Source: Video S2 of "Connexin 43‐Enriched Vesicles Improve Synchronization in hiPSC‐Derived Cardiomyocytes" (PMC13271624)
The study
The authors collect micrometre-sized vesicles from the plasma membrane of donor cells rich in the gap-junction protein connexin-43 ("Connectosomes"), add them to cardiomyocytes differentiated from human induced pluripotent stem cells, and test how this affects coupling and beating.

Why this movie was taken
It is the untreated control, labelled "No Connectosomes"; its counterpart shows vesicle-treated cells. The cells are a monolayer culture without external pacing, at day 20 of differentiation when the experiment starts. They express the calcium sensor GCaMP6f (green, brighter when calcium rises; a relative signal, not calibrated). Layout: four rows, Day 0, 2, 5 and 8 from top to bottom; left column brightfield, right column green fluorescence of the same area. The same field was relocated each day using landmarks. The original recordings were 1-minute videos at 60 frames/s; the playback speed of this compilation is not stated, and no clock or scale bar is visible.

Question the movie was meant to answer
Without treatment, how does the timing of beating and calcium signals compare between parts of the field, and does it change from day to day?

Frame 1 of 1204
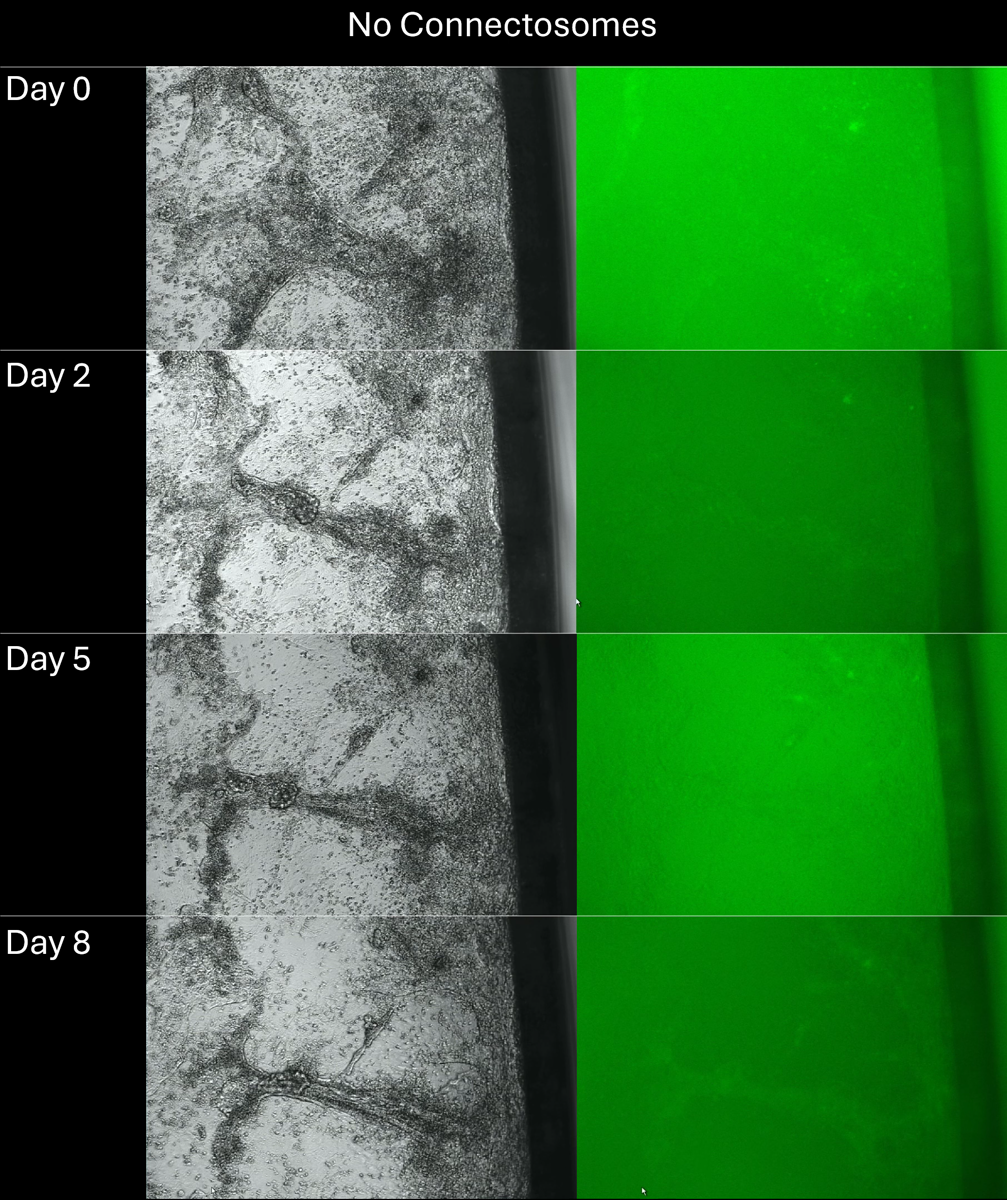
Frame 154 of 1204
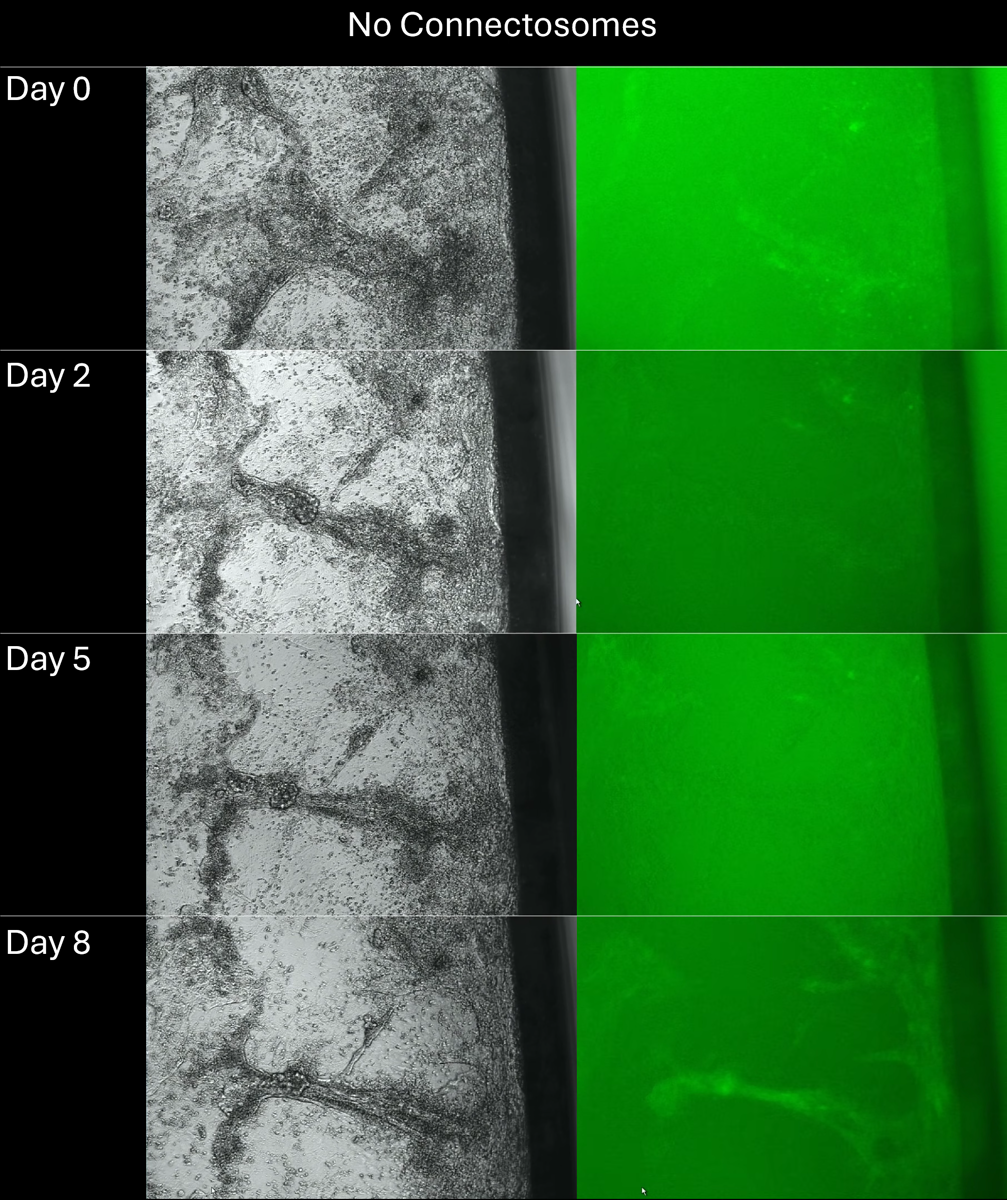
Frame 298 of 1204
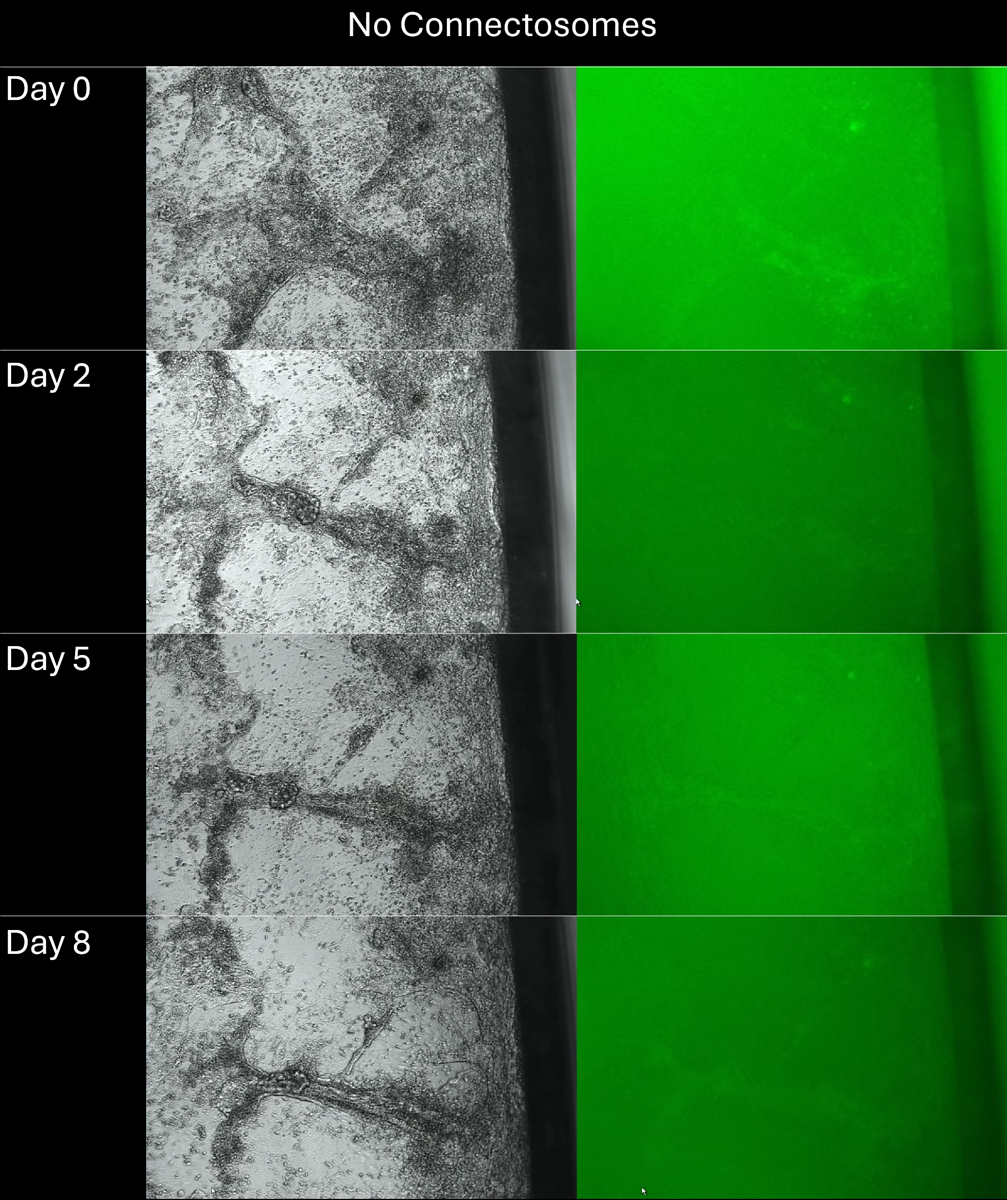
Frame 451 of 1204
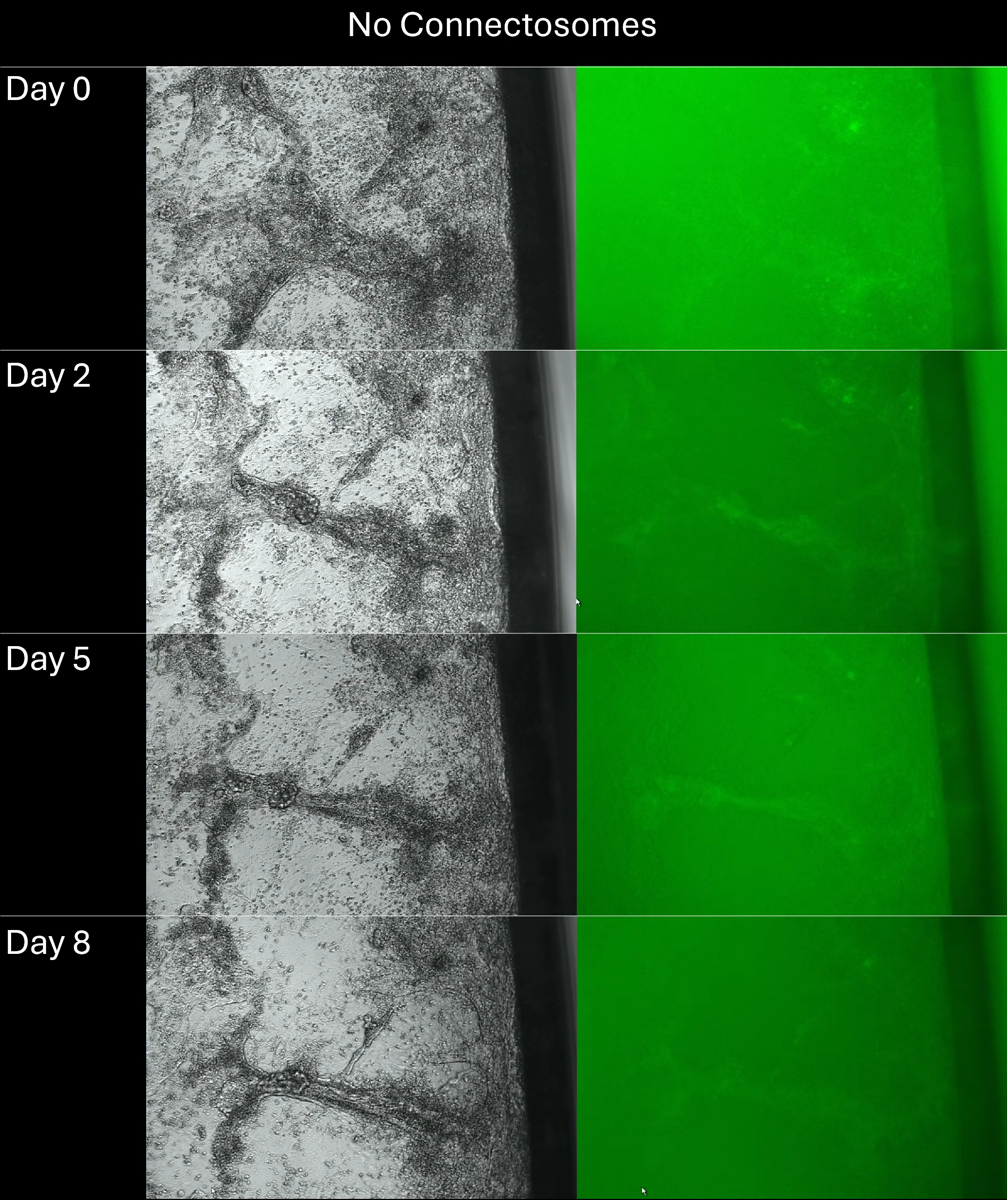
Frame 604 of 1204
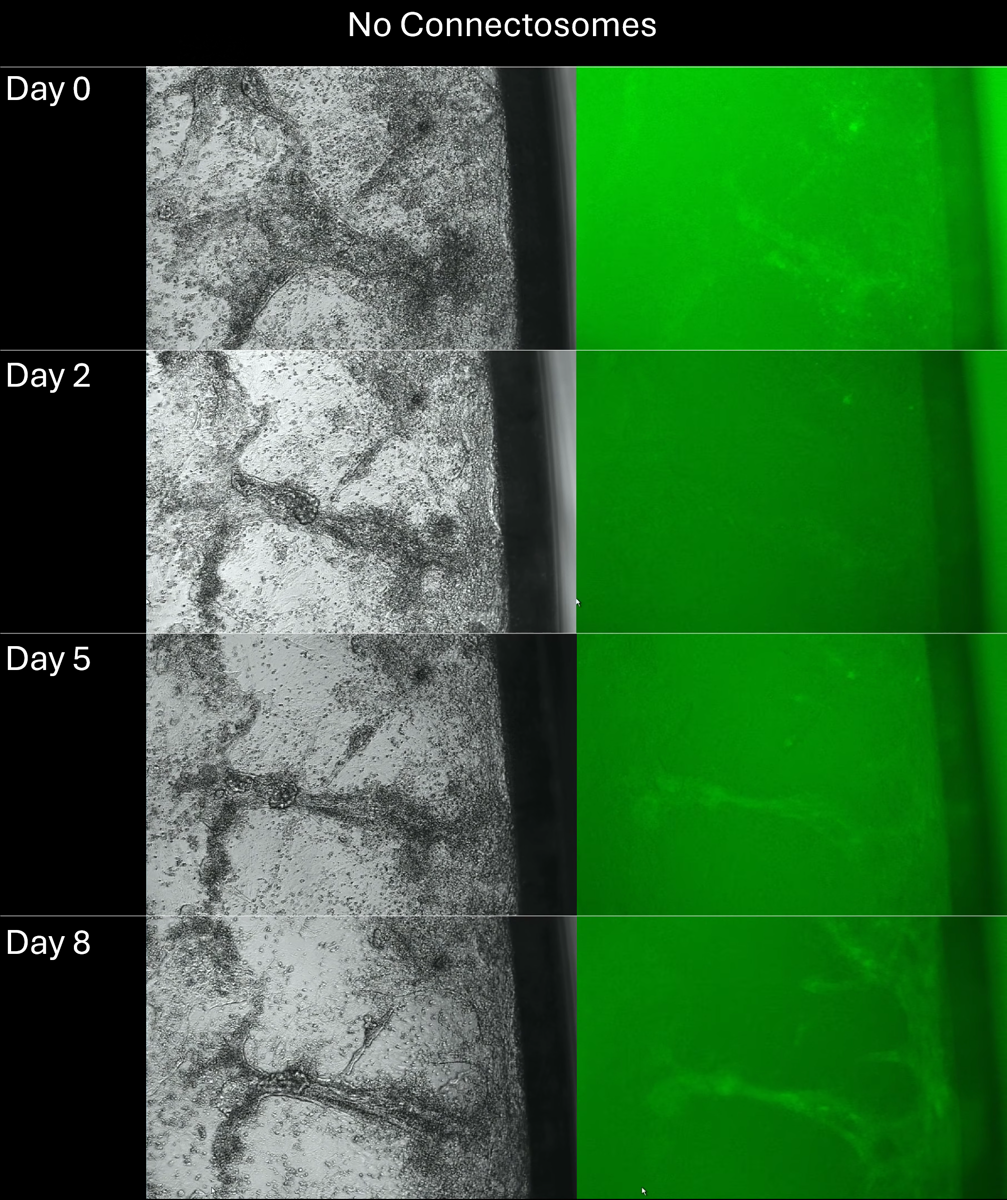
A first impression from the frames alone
The cord drops every third near-wall beat after a growing delay, like 3:2 Wenckebach block. Seen: near-wall cells fire about every 53 frames and the cord follows one beat closely, the next later, then stays dark (near-wall beats without the cord near 163, 325 and 484, and the same grouping to the end). Established: increasing delay before a dropped beat is the signature of conduction through incompletely recovered tissue. Inference: the junction between a small near-wall source and the larger cord has a low safety margin. In an untreated control this apparent disorder is an ordered block, so a simple synchrony score would miss its cause.

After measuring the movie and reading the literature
Heart-cell strand skips every third incoming beat
In one untreated dish of human stem cell-derived heart cells, filmed on day 5, a strand that looks out of step with its neighbours answers the first two of every three of their beats, the second more slowly than the first, and misses the third in 7 of 7 complete cycles, as expected when a beat reaches cells that have not yet recovered.

The tests that would prove the mechanism, pacing or silencing the near-wall cells, voltage imaging and changing connexin-43, cannot be run on this movie. What follows is timing evidence from one untreated field.

On Day 5 the near-wall cells fired 22 times and the long cord 15 times. The cord followed the first beat of each group after about 5 frames, the second after about 11, and missed the third in 7 of 7 complete cycles; 0 of 15 cord beats came without a near-wall beat. The delay difference is about one picture update, but it holds at four rise thresholds, and holding alone produced it in 0.02% of simulations. Shuffled cord intervals do not reproduce the locking (p=0.0002). Near-wall amplitude does not fall on missed beats.

Averaged maps place the delay and the loss on a short wall segment before the junction. On the third beat, activity reaches mid-wall, weakened, and the junction stays dark.

Other days give partial support. On Day 2 the cord moves from 2:1 to two-of-three groups, and 5 measurable drops fall at short recovery times. On Day 8, at a slow rate, 6 of 6 beats are conducted. On Day 0 the direction is reversed, with one certain drop; a second is too near the end of the file to count.

Some measurements go against a simple recovery rule. On Day 5, four conducted beats had shorter recovery than the longest-rested dropped beat. On Day 2 the delay-recovery relation is not significant (p=0.10), and on Day 8 there is none. Day 5 recovery is also partly set by the preceding delay.

The observation is therefore confirmed. A 3:2 Wenckebach-type block is the likeliest reading, at about 75%; a cord pacemaker mode-locked to its neighbours remains possible. The first reader's small-source, large-cord mechanism is untested, and the top-left cluster, which leads every second near-wall beat, suggests a driver outside the field.

The paper scores peak timing and describes untreated cells as irregular and unsynchronized; the text passages and Figures 4, 5 and 6 that I looked at report no ratios or dropped beats. Video S1 has no 3:2 case but does have a 2:1 field before treatment and 1:1 on Days 2 and 5. Since the untreated field also reaches 1:1 by Day 8, that change alone cannot be credited to treatment. The nearest paper opened reports 3:2 Wenckebach block in a patient's His bundle. This is a new instance of a classical rhythm, useful mainly for how synchrony in such cultures is read.

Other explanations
1. Cord as its own pacemaker, mode-locked 3:2: about 15%. For: it too can give two alternating phases, and the shuffle test does not exclude it. Against: 0 of 15 and 0 of 10 unprompted cord beats (Days 5, 2); the cord waits about 160 frames on Day 2 and 210 on Day 8 without firing, though intrinsic rate may differ by day. Needs silencing; not run.
2. Independent rhythms in this Day 5 pair: under 2%. Lag spread 3.9 against 11.8, p=0.0002.
3. Common off-field driver with separate routes, 1:1 to near-wall, 3:2 to cord, 2:1 to top-left: about 25%, overlapping the best explanation because it also needs block. For: top-left 11 beats to 22, leading slightly. Against for the cord: delay and loss arise on the visible wall.
4. Frame holding, bleaching or background: under 3%.
5. Calcium-only failure, with the action potential arriving: about 5%. Voltage was not imaged.
6. Low coupling or source-sink mismatch at the wall segment, alone or with slow recovery: about 35% as the main limit. Cannot be separated here.

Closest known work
NEAREST OPENED: PMC8485820, human His-bundle case with 3:2 and 4:3 Wenckebach, conduction delay growing from 76 to 110 ms before the blocked beat. Same rhythm; patient conduction system, electrical recording. Left as new: the same 2-of-3 pattern, by calcium, in one spontaneously beating hiPSC-cardiomyocyte field labelled unsynchronized.
PMC10891142 (opened): two-cell simulations, intermittent responses at intermediate coupling and 1:1 at higher coupling. In silico, through fibroblasts.
PMC4585316 (opened): stem-cell-derived and primary myocyte strands, slow uneven conduction, no block observed; cites block in mixed Cx43 strands (those papers not opened).
PMC8178324 (opened): joined clusters take one slower common interval; no dropped-beat sequence in the passages read.
PMC7765075 (opened): conduction-time fluctuation in human ES cardiomyocyte lines; none in the passages read.
PMC5929561 (opened): conduction through fibroblast spheroids; none in the passages read.
PMC6864514 and PMC4452796 (opened): no match for the block terms searched.
PMC13271624 (source, opened): no block analysis found.
PMC11604727 (abstract only): group beating in frog heart, 1873.
Ten searches of titles and abstracts gave no hiPSC-cardiomyocyte 3:2 case; a weak negative.

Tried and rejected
NMF components mixed the Day 5 near-wall cells with background; replaced by regions with local background. Frame holding as cause of the delay difference: rejected. Top-left firing as cause of early or late cord beats: not supported, delay follows beat position. Independence by shuffled cord intervals: rejected. A clean recovery threshold on Day 5: not upheld, 4-5 conducted beats overlap one drop at 3 of 4 thresholds. The second Day 0 drop: withdrawn, too close to the end of the file. Calibration to seconds: not possible.

